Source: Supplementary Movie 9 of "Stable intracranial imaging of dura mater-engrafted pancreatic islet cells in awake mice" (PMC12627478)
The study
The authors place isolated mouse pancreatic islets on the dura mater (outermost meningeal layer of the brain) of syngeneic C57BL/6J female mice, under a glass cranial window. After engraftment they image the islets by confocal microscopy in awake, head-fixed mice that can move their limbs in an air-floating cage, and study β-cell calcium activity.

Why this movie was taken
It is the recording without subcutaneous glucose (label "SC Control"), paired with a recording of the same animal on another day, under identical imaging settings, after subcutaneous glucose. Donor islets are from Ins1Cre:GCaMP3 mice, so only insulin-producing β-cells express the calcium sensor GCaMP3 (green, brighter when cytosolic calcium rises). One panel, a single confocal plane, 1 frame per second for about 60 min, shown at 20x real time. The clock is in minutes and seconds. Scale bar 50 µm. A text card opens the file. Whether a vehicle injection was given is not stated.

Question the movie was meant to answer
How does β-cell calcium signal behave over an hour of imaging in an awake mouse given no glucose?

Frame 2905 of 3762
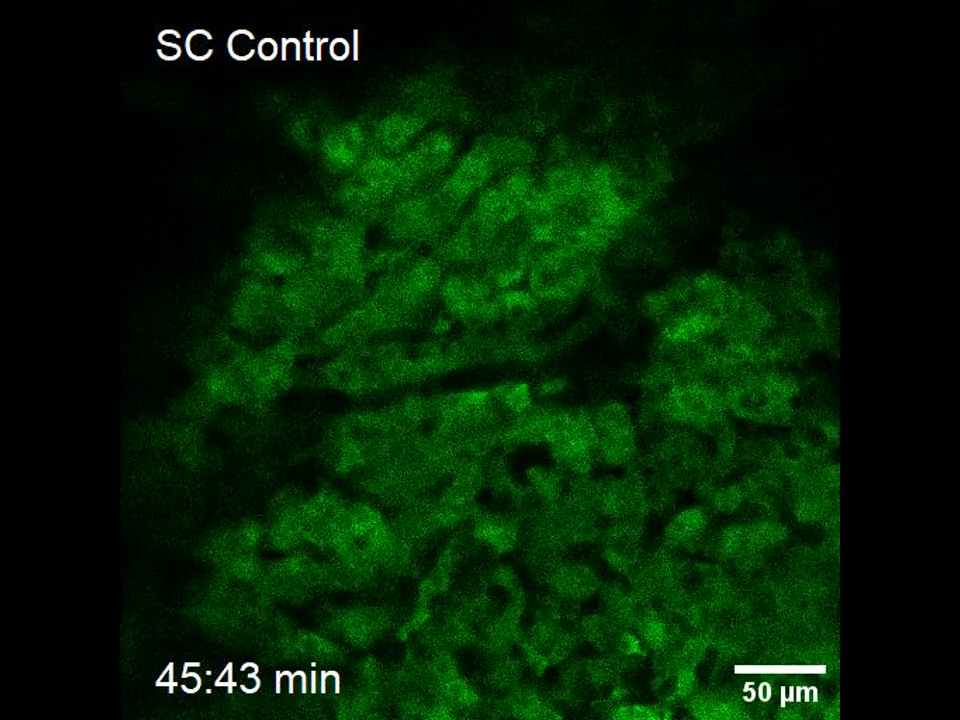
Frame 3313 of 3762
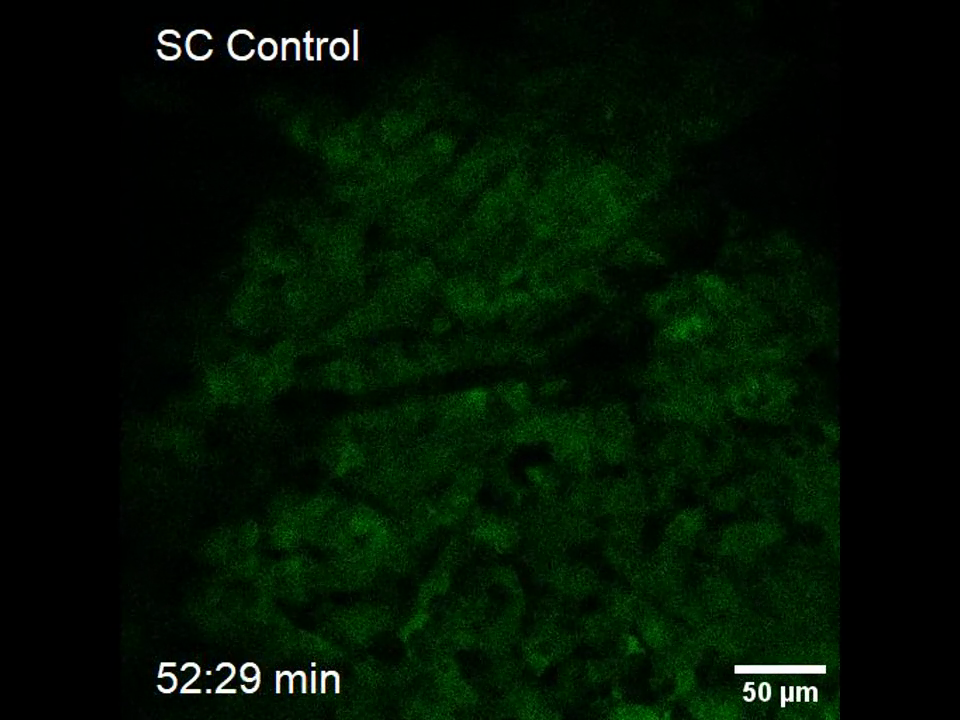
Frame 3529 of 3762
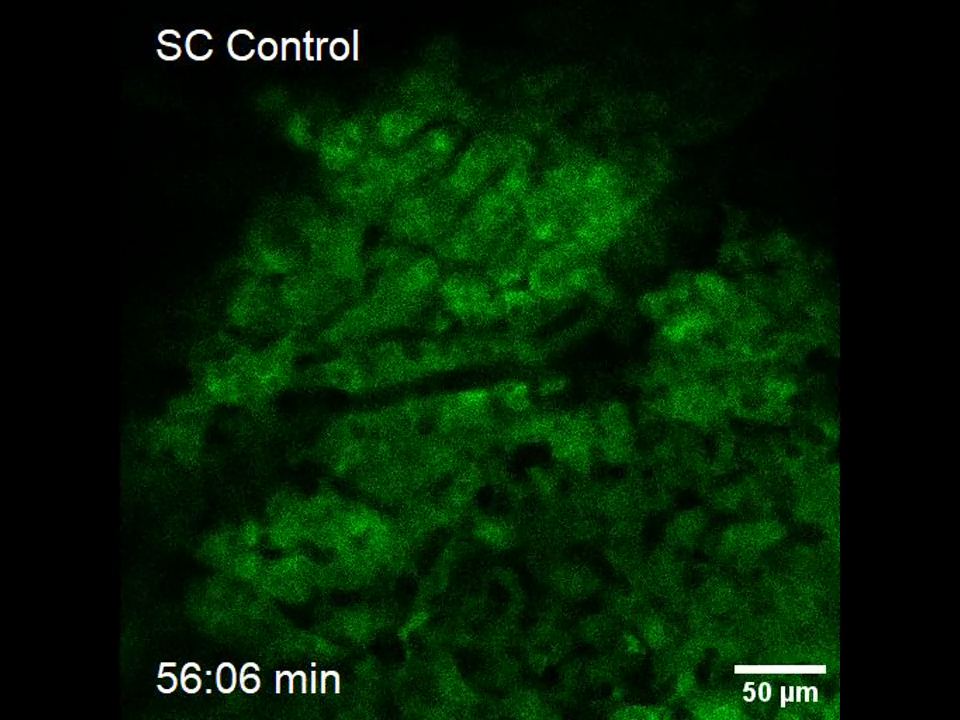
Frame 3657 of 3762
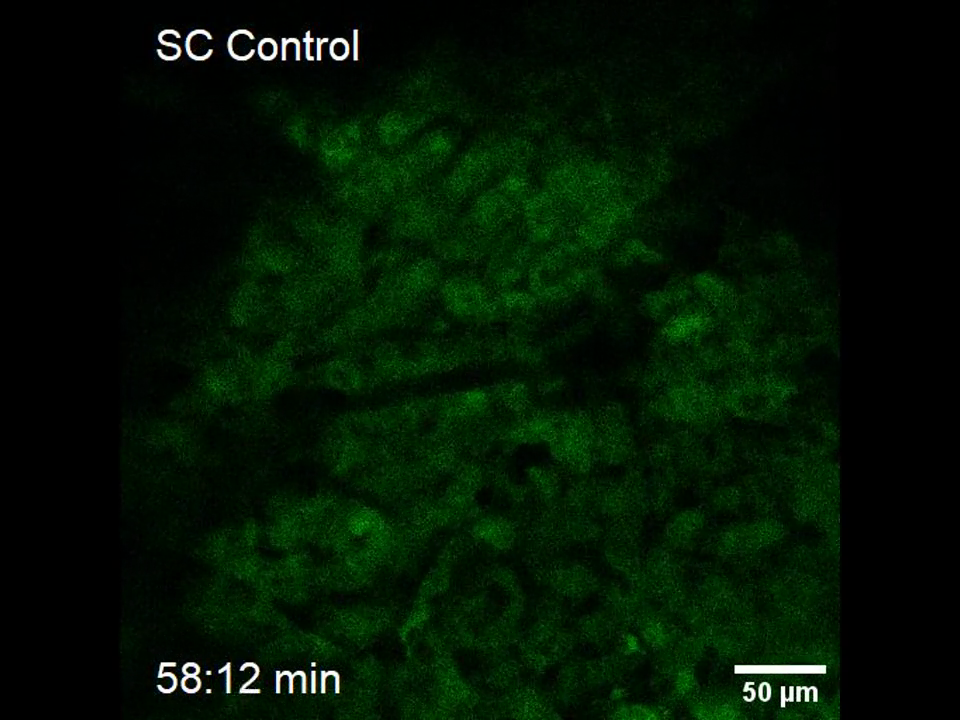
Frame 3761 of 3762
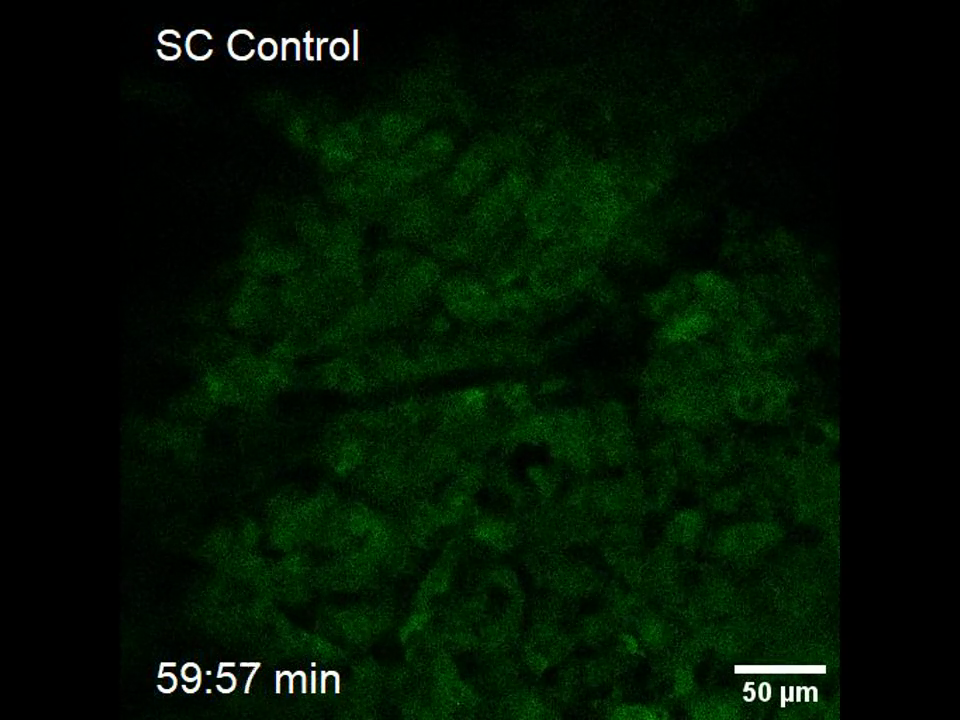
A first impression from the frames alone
Tissue-wide recruitment delays, then fails, while the deep β-cells keep their rhythm. Seen: in the burst before the last, the deep cells lead the upper region by about 25 s. In the last cycle (58:54-59:36) they reach nearly their usual peak while the other regions show only brief partial rises that alternate in place. Earlier onsets differed mostly by seconds. Established: β-cells are coupled by connexin 36, and coupling strength and excitability set how far activity spreads. Inference: the graft may be several oscillators held together only marginally, so the deep pacemaker persists when spread fails. The upper cells may have been recovering after their late previous burst, glucose may have fallen, or coupling may have weakened. It is one complete failure and the recording ends just after it.

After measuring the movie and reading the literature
Insulin-cell wave stalls after several delayed spreads
In one graft of insulin-producing cells in an awake mouse, 30 of 31 calcium bursts led by one patch spread across the field, five of the later ones late, and in the last one only that patch and its neighbours fired strongly while the rest just flickered.

β-cells in this graft fire slow calcium bursts about every two minutes, and a patch at the bottom centre of the field starts nearly all of them. The first reader said spread was late in the penultimate burst and failed in the last. Both are in the pixels. The upper region follows by 28 s in the penultimate burst; in the last it reaches 0.19 of its usual height, against at least 0.83 in the other 30. Only 13% of tissue tiles are recruited. Motion and focus do not explain it.

What cannot be tested comes first: full-rate timing, glucose, coupling and the third dimension. The cause is therefore open, and one burst of 31 failed. The cells called deep are only lower in the picture. Nor does the leader escape: its last burst kept the normal interval but was its weakest and shortest, so a fall in excitability across the tissue fits as well as weakened coupling.

Was failure preceded by growing delay? By fits and starts. Upper lag exceeds 12 s in 0 of 17 bursts before frame 2200 and 5 of 13 completed bursts after, a split chosen after looking; lag rises with time (rho 0.64). Against this, whole-tissue spread was already wide in two early cycles and the lower-left shows no trend. Four of five delayed cycles open with a brief upper rise that dies, one does not, and the test favours late cycles because it searches a longer window. Lag does not follow rest.

Incomplete events are not confined to the end. One occurs at 4:18, and the same graft after glucose shows them from another leading edge, without trend. Of two other movies opened, one repeats it; it is the same graft, so nothing wider is claimed.

The flanks alternate over six samples in the last cycle, but p = 0.10 is the best six samples allow, the frame correlations are mixed and sampling may alias it. It stays a lead.

The paper passages and figures read do not report regional failure. Fig. 6g's glucose trace is Movie 10 shifted by 4.9 min, but its no-glucose trace does not match Movie 9 at any offset, from peak times read by eye. The nearest work, known to me from its abstract only, reports abortive waves with persisting leaders in eye-engrafted islets under hyperglycaemia. New here are the awake graft without glucose and the cycle-by-cycle delays.

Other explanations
Not mutually exclusive; figures are how likely each contributes.
(a) Focus or motion artefact, 3%. For: about 5 px drift. Against: neighbouring zones fire in the same frames, baselines stable.
(b) Sporadic incomplete waves with no real late change, 40%. For: event at 4:18, Movie 10 events mid-recording, early wide spreads at 1177 and 1534. Against: 5 of 5 upper lags above 12 s come after frame 2200.
(c) Whole-tissue fall in excitability with the leader least affected, 40%. For: the leader's final burst was its weakest and shortest. Against: onset interval normal.
(d) Upper cells still recovering, 10%. For: rest 49 s before the failed cycle. Against: rests of 35 and 46 s preceded 3 s lags; lag against rest rho -0.23, p = 0.22. Lower-left leans the other way (0.34, p = 0.07).
(e) Rundown or light damage, 25%. For: tissue peak falls from about 90 to 66 grey levels. Against: Movie 10 dims too without a spread trend (rho -0.01).
(f) Falling glucose: not measured during recording, cannot tell.
(g) Several fused islets with weak bridges, 25%. For: borders partly follow the cleft and side lobe. Against: most cycles cross within seconds.

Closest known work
Nearest: PMC11996457 (opened, abstract only). Islets engrafted in the mouse eye in vivo; hyperglycaemia or loss of a host Gck allele gives 'incomplete and abortive' waves while leaders largely persist. Same phenomenon. Left as new: an awake dural graft given no glucose, cycle-by-cycle lag, failed precursors before late spread, and the same graft on two days.
PMC11820133 (passages): isolated islets; edge leaders, wave axis changes in 57% of 25 islets. Same: regional leaders that shift. Differs: no failed spread in the passages read.
PMC5743929 (passages): slices and model; local to global wave sizes. PMC6624746 (passages): modelled waves often confined to sub-regions at lower stimulation. Same principle, different time scale (fast waves after a glucose step).
No spiral or re-entrant islet wave paper found in one search.

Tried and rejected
First onset code failed where pulses merged; redone. Refractory account: no relation with rest. Steady lag build-up: rejected, delayed and prompt cycles are mixed. Time trend in Movie 10: none. Focus and motion: excluded as main cause. Skipped frames: not available. Left-right alternation as a firm claim: not established (p = 0.10).

